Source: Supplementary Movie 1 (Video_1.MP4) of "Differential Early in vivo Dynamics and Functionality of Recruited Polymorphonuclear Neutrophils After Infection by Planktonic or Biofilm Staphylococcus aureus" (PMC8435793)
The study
The authors inject Staphylococcus aureus, either as free-floating (planktonic) bacteria or as biofilm, into the skin of the mouse ear pinna, and compare the early innate immune responses using intravital confocal imaging, flow cytometry and cytokine assays.

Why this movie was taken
It is the planktonic condition; a companion movie shows biofilm. An anaesthetised LysM-EGFP transgenic mouse received an intradermal injection of about 5 million planktonic S. aureus SH1000 carrying mCherry. Green is EGFP, marking innate immune cells (phagocytes: neutrophils and monocytes/macrophages). Magenta is mCherry, marking the bacteria; hairs are autofluorescent and also appear magenta. Single panel at the injection site, spinning disk confocal, 10X objective, each frame an average projection of a z-stack, about 73 s apart. The printed clock gives hours:minutes after injection, from 02:50 to 03:06 in the usable frames. Scale bar 100 µm.

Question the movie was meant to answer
Where are the EGFP-positive cells relative to the injected planktonic bacteria in the first hours of infection, and how, if at all, do they move?

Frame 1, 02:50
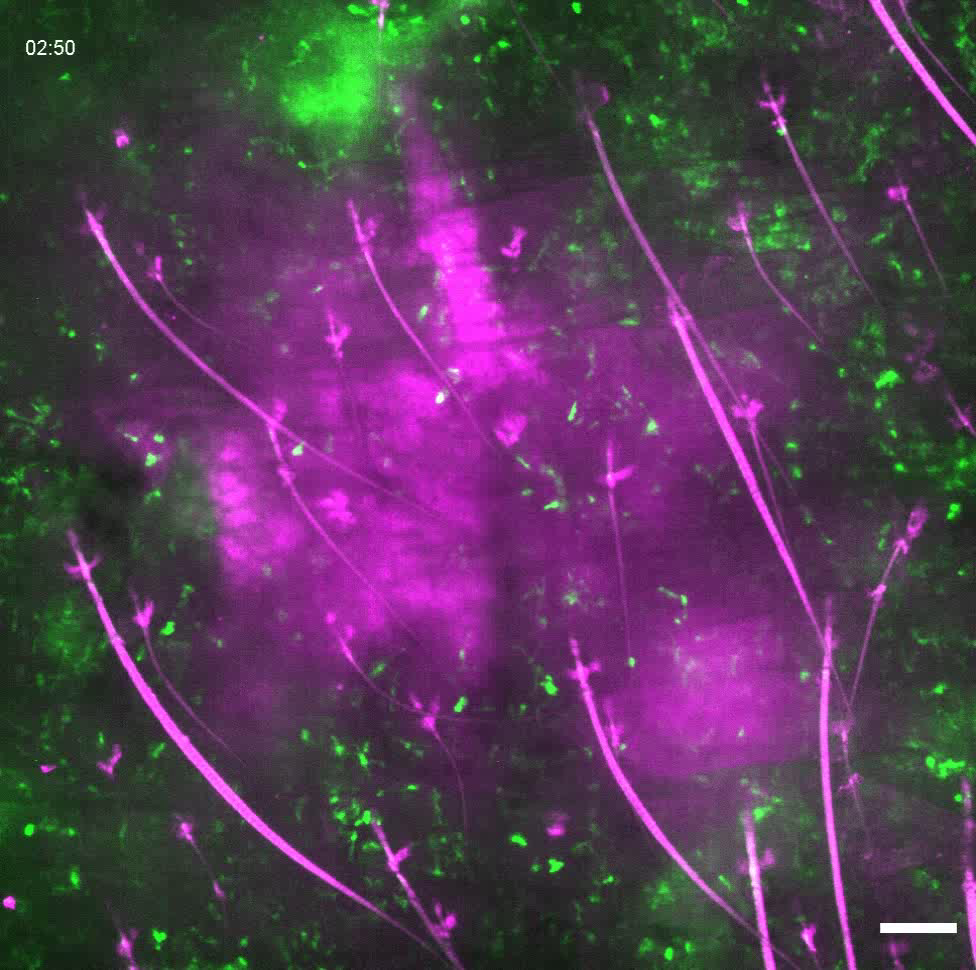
The system is the dermis of a living mouse ear nearly three hours after about five million planktonic *S. aureus* were injected into it. In skin generally, resident macrophages and other cells sense bacterial products and release chemoattractants. Neutrophils then leave nearby venules, crawl through the collagen matrix and engulf the bacteria, with monocytes usually following. LysM-EGFP marks these phagocytes, typically brightest in neutrophils, but cannot identify each cell by itself. The movie asks whether phagocytes reach free bacteria and how they move there.

The bacteria occupy a broad, uneven deposit, with dense patches and a streak that may follow the needle track. Single cocci are not resolved, and the mCherry haze probably combines many bacteria at several depths. The sharp curved shafts and the small clumps at their bases are autofluorescent hairs and probably their follicles or glands, not bacteria.

Phagocytes are already present, many around the deposit and fewer, scattered ones within its area. Some are compact and others elongated or irregular, shapes compatible with crawling. A large hazy EGFP mass beside the streak's end is probably a dense phagocyte cluster. A few cells inside the deposit carry both signals, suggesting contact or uptake, though the averaged z-projection could simply superimpose them. One frame cannot show migration.

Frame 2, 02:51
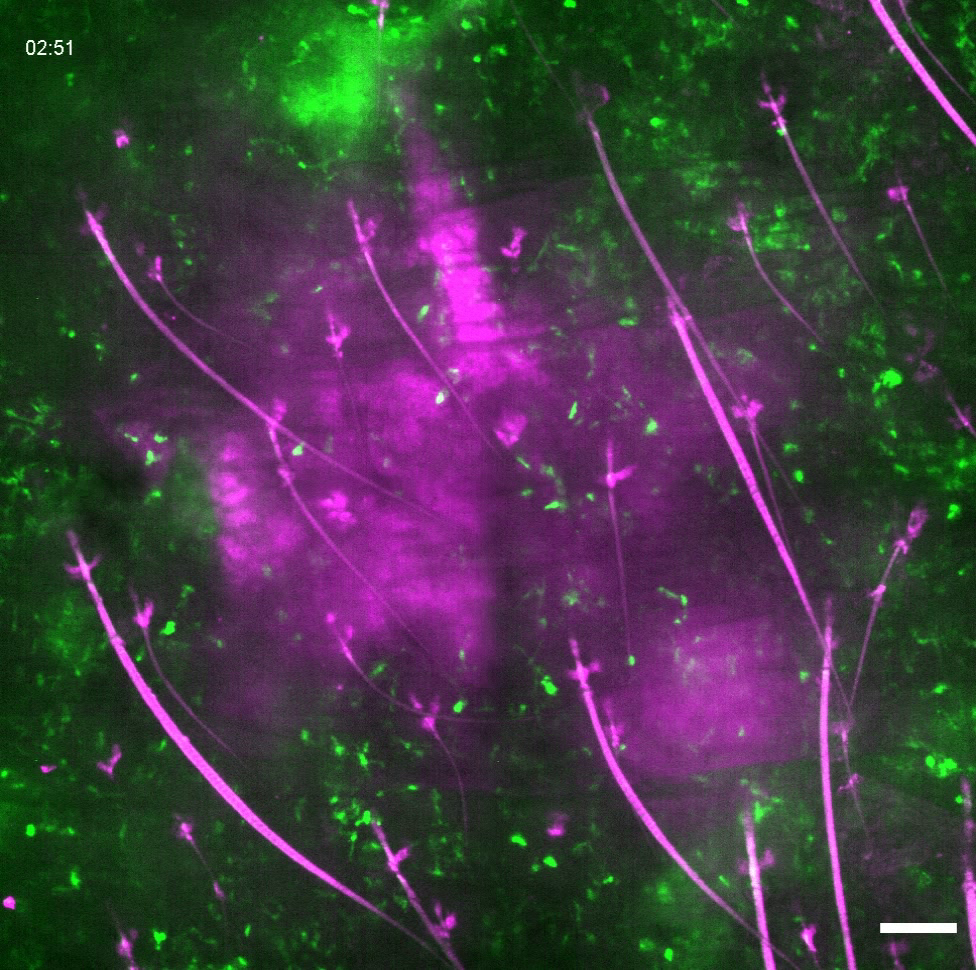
Over this single interval of about 73 s, the phagocytes largely hold their positions, and no wave of cells enters the bacterial deposit. Rounded and elongated EGFP-positive cells within the deposit reappear in nearly the same places, including the two carrying both signals beside the dense streak. That persistence fits cells held in place, perhaps while handling bacteria, but does not prove uptake. A few cells outside the deposit have already moved: one compact phagocyte below it and another beside the dense EGFP mass each shift by 8–10 µm.

Neutrophils crawling in infected mouse tissue have a median speed near 8 µm per minute (PMC2645696), so these shifts suit active crawling, but one interval could miss slow or intermittent migration and cannot establish direction. The bacterial deposit keeps its shape, with no visible spread or clearance. General EGFP brightness stays level, so there is no sign of bulk recruitment. The mCherry signal drops, but by about the same amount in bacteria-free tissue, which points to a display change rather than bacterial killing.

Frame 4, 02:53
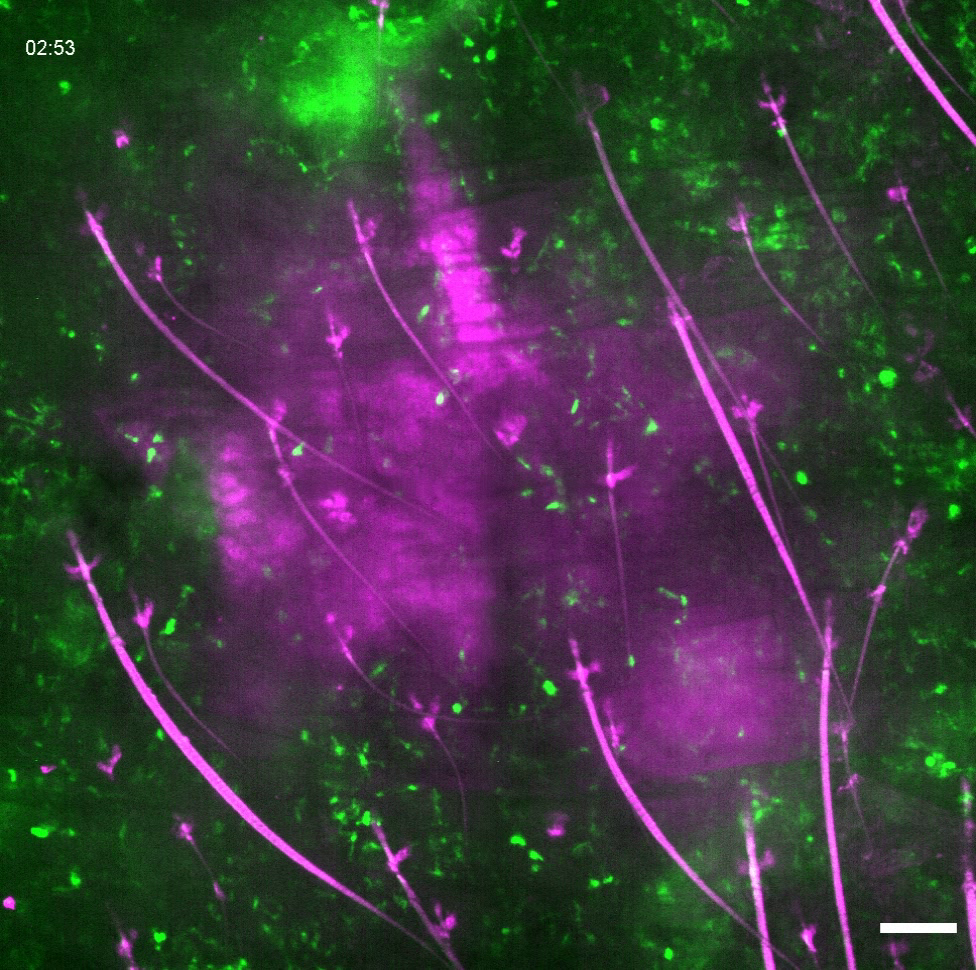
Most phagocytes, in the bacterial deposit and around it, stay anchored, while a minority in the surrounding dermis crawl. Beside the dense streak, the two cells carrying both signals remain in place, as do the elongated cells nearby.

Outside, the clearest crawler is a compact cell below the deposit that moves about 20 µm in 2.4 minutes toward a bright, stationary neighbour. Near the streak's end, another phagocyte thickens and shifts about 16 µm. Well away from the deposit, a compact cell lengthens and its centre moves by about 10 µm. These paces are compatible with neutrophil crawling. A few other EGFP-positive cells become visible at the periphery, perhaps by moving into the imaged depth. These movements share no clear direction toward the bacteria.

Cells in the deposit may be held by contact with bacteria or by phagocytosis; in this ear model, phagocytes touching planktonic *S. aureus* slow down (PMC6990489). *S. aureus* toxins that injure phagocytes could also immobilise them, but neither is shown here, and the many still cells outside need another explanation. The dense EGFP mass and the bacterial deposit keep their outlines, so neither swarming nor clearance is evident.

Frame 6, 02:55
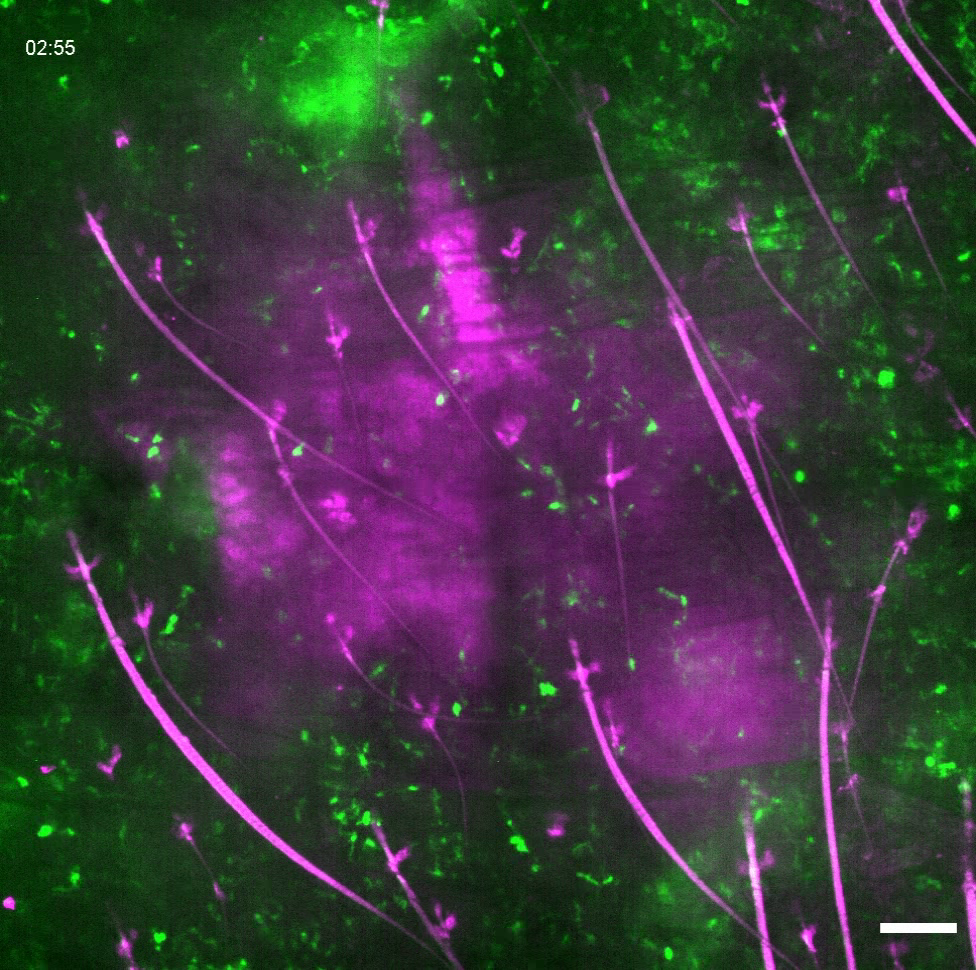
A minority of phagocytes now crawl clearly in the dermis outside the bacterial deposit, among many that stay still. Below the deposit, the EGFP-positive cell that set out earlier closes in step by step on its brighter neighbour, covering roughly 20 µm in about 2.4 minutes, until the two touch. Close by, another crawling cell stretches out and pulls away from a stationary companion. Beside the dense EGFP mass, a compact phagocyte moves about 24 µm away from it, and at the far side margin another shifts by about 20 µm.

These speeds, around 8–10 µm per minute, suit neutrophils pulling themselves through collagen by actin-driven protrusion and contraction, although LysM-EGFP cannot exclude monocytes. Their paths do not converge on the bacteria. The approach of one cell to another could reflect local signalling between phagocytes or simply chance.

Within the deposit, the double-signal cells and their elongated neighbours still nearly hold position, so sustained restraint or inactivity now looks more likely than a brief pause. The bacterial deposit keeps its outline and pattern while its mCherry slowly dims, which by itself does not show clearance.

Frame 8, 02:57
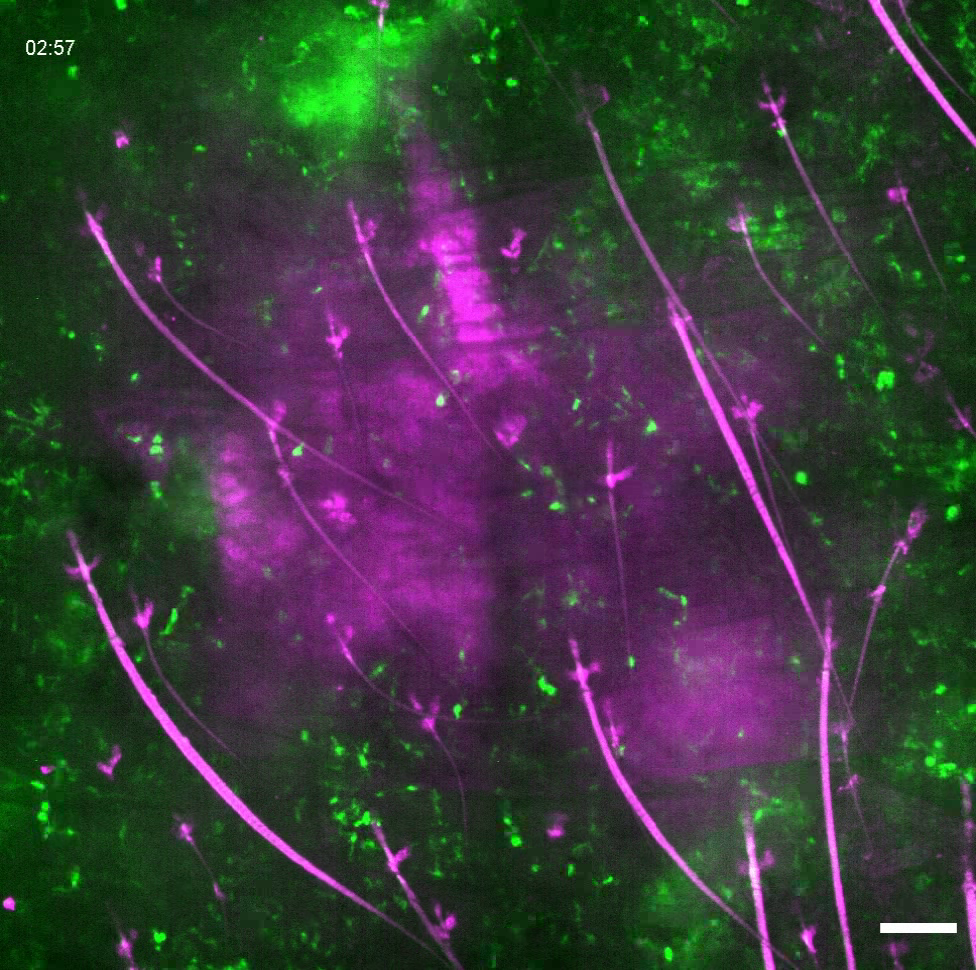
The mobile phagocytes outside the dense bacteria keep crawling and remodelling, while most others stay still. In the dermis well to the side of the deposit, a broad EGFP-positive cell first rounds up, then gives way to a chain of small bodies running at right angles to its original long axis. This could be one cell repolarising and stretching, or neighbours arriving to line up with it. The chain runs alongside the deposit, so it gives no sign of attraction to the bacteria.

Below the deposit, the cell that reached its bright neighbour can no longer be told apart from it, while a second body brightens on the neighbour's bacterial side, about 30 µm ahead. The arriving cell may have slid past, or a cell already there may have come into focus. Near the dense mass, a compact phagocyte crawls on by about 20 µm. A second, at the streak's tip, blurs and shifts by a similar distance around it.

The double-signal cells beside the streak have held position for about seven minutes, while one elongated cell in the deposit creeps by about 11 µm. The bacterial deposit keeps its outline but dims, and the dense phagocyte mass shows no growth.

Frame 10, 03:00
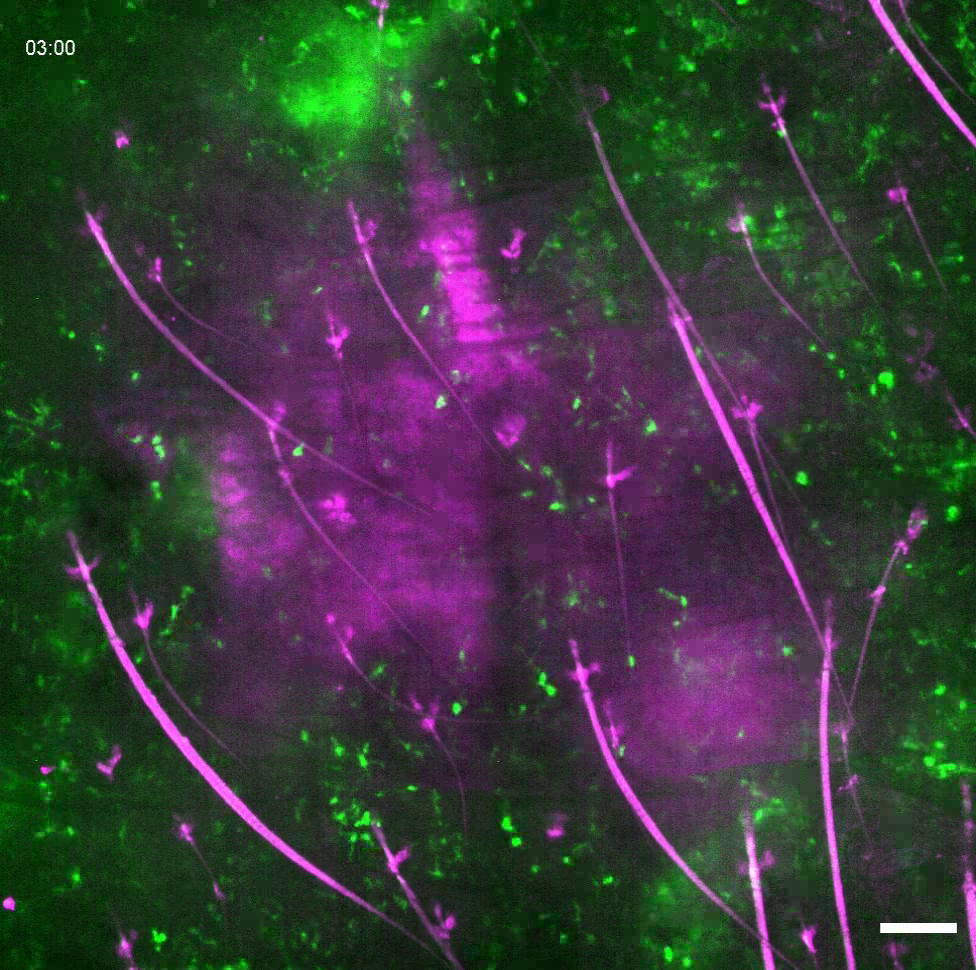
A phagocyte crawls around the tip of the bacterial streak and reaches the border of the dense EGFP mass. It is the cell that approached the tip from the side earlier; it is drawn out at 02:59, then compact at 03:00, after moving about 20 µm since 02:57. It heads toward the mass rather than into the bacteria. One arrival is not swarming, and the mass itself does not grow.

In the surrounding dermis, a lobed cell or cell group to one side of the deposit rounds into a compact body, while a small neighbour shifts about 12 µm away from it. The rod-like form on the opposite side separates into a body that edges forward and a thin strand left behind, most simply one stretched cell moving its bulk ahead. Inside the corner of the smaller bacterial patch, a phagocyte brightens and crawls about 20 µm, so cells among bacteria are not all immobile. The compact cell beside the dense mass crawls on by about 24 µm.

The double-signal cells have now stayed put for about ten minutes, longer than a brief pause in crawling. The deposit keeps its outline, with no measurable retreat of its edges.

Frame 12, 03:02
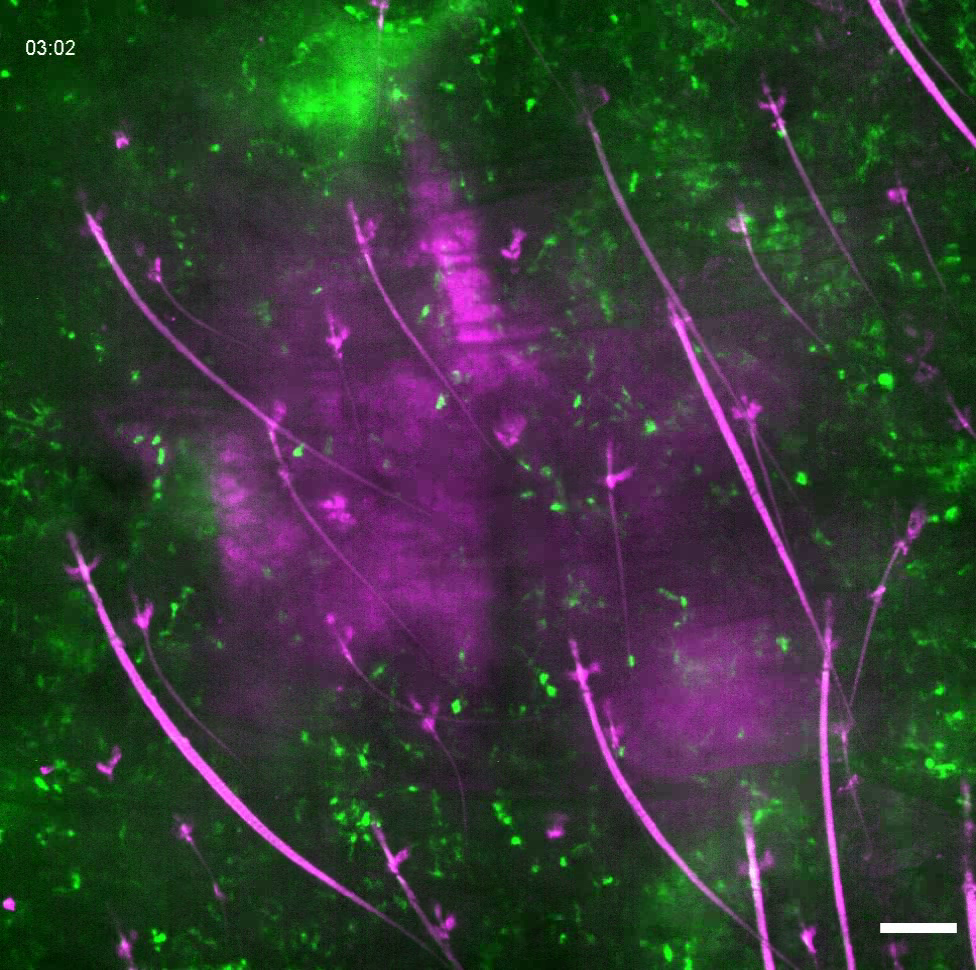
The phagocytes outside the bacteria are still crawling and repolarising locally, without converging on the deposit. Just below it, a compact EGFP-positive pair draws out into a chain, mostly after 03:01, and its leading body lies roughly 20 µm nearer the bacteria. That pace is plausible for a neutrophil, but one stretching cell or two separating cells would look similar, and a single case does not establish chemotaxis.

In the dermis beside the streak, another phagocyte brightens by 03:01 and then elongates, probably as it enters the imaged depth. At the opposite edge of the deposit, a group of neighbouring bodies rearranges into a line that runs along the bacteria. Beyond the hair-crossed edge, one small cell leaves a bright cluster, moving about 15 µm, while another crawls along a hair shaft.

The phagocyte that rounded the streak's tip moves about 12 µm farther from the bacteria and broadens against the dense mass. This suggests that it is joining the edge of the cluster, although one cell does not show continuing recruitment. The double-signal cells have now held position for about twelve minutes, and the bacterial deposit keeps its outline as its mCherry dims.

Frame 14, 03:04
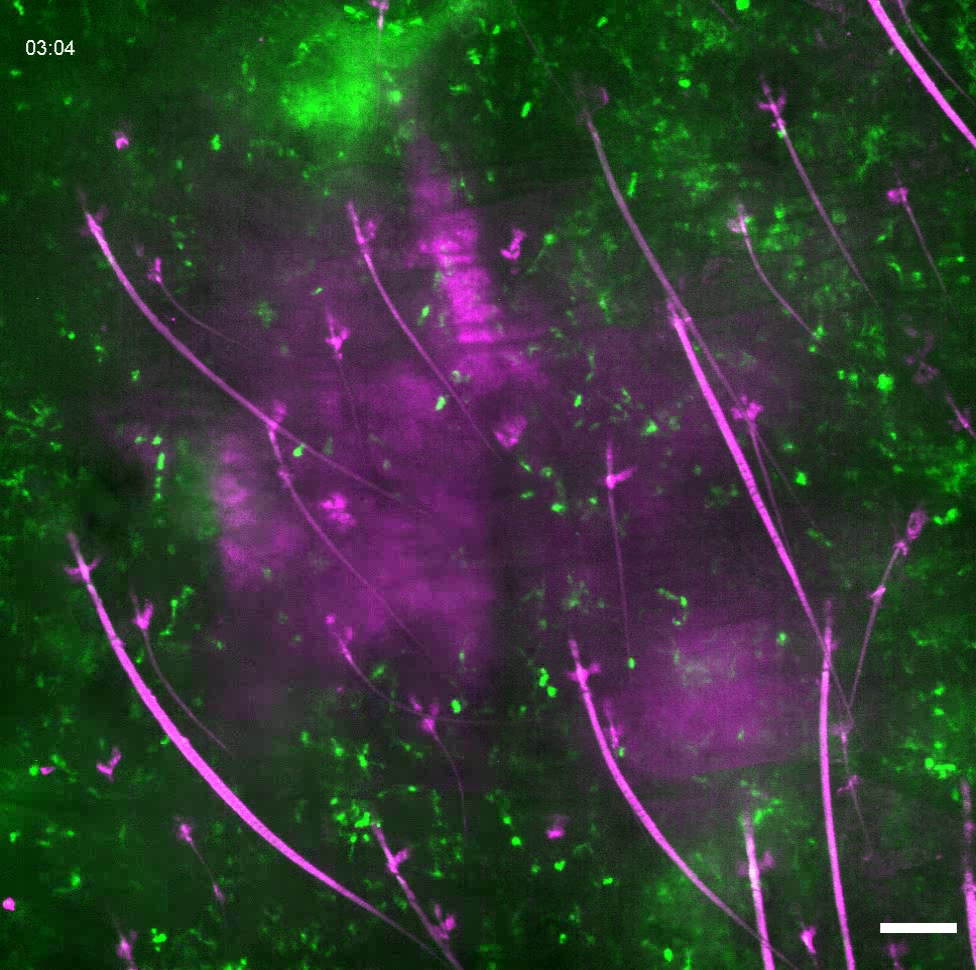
Phagocytes outside the dense bacteria keep crawling, and one continues toward the deposit without reaching it. Below the deposit, the leading body of the chain moves about 16 µm farther inward and dims, probably as it leaves the imaged depth, while the two compact bodies behind it stay put. This is a sustained inward run by what is probably one cell, still well short of the bacteria.

At the edge of the smaller, separate patch of bacteria, a hook-shaped EGFP-positive form becomes more continuous by 03:03. Its two ends have not moved, so the faint bridge between them may be a thin process or a slight depth change; it gives no evidence of extension toward the patch.

Beyond the hair-crossed edge, a small phagocyte crawls about 24 µm along a hair shaft, and a second, which left a bright cluster, moves about 17 µm toward a stationary neighbour. Another compact cell appears beside a different hair shaft, and others far from the bacteria, probably by entering the imaged depth.

The line of bodies at the deposit's side keeps its alignment, and the double-signal cells have now held position for about fourteen minutes. Neither clearance nor growth of the dense phagocyte mass is evident.

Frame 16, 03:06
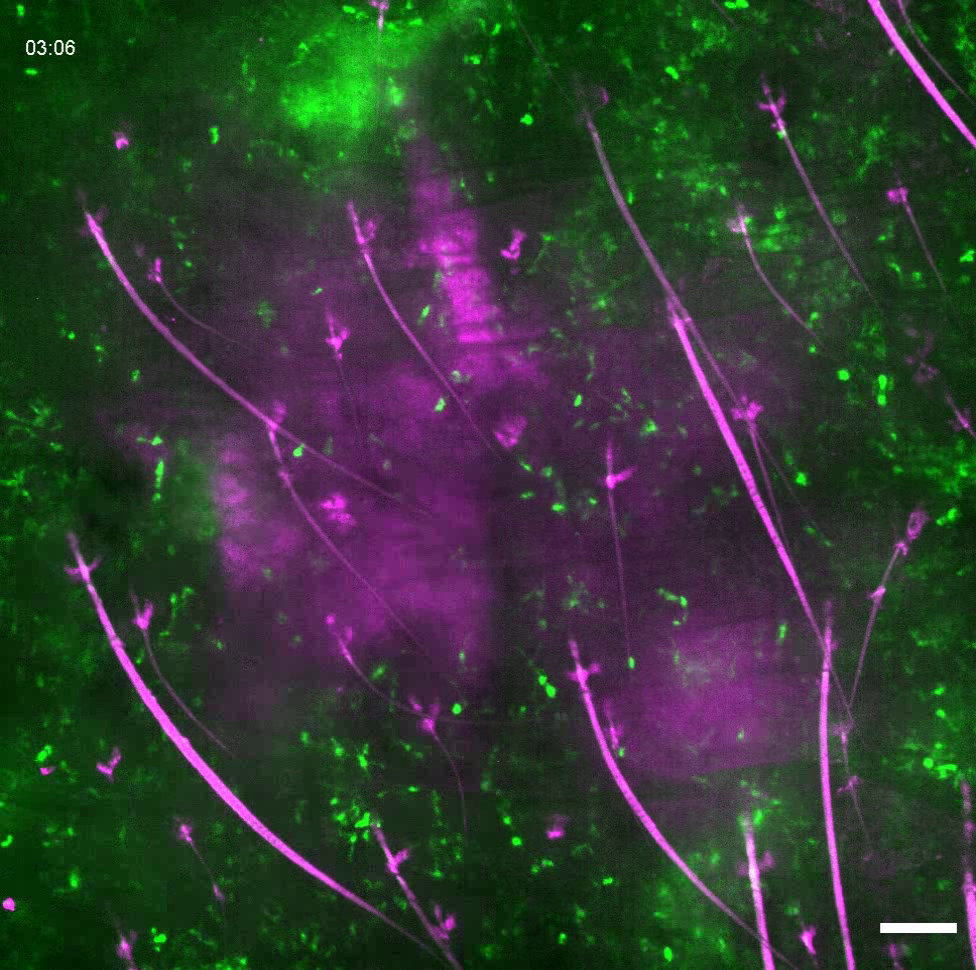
The mobile phagocytes keep crawling and regrouping, with no coordinated advance into the deposit. In the dermis well beyond the deposit's hair-crossed edge, a compact, lobed EGFP-positive body draws out by 03:05 and becomes two stacked lobes by 03:06. Its length, nearly 50 µm, is more than one neutrophil usually spans, so probably two touching cells are separating. Beside it, the small cell that had left this cluster reaches its stationary neighbour, and the two become one compact body without losing signal, so they have probably come into contact. Near the dense mass, an elongated phagocyte rounds up as it crawls a further 15 µm.

Below the deposit, the dim leading body continues another 15–20 µm inward, ending roughly 60–70 µm from the deposit's edge. The cell inside the smaller patch's corner still moves, by about 10 µm, roughly along the patch rather than deeper into it.

The double-signal cells have held position for about sixteen minutes, and neither the deposit's outline nor the dense mass visibly changes. Over this window, phagocytes surround and sparsely occupy the bacteria; most are still, and a minority crawl without a shared direction. Killing and uptake remain unresolved.

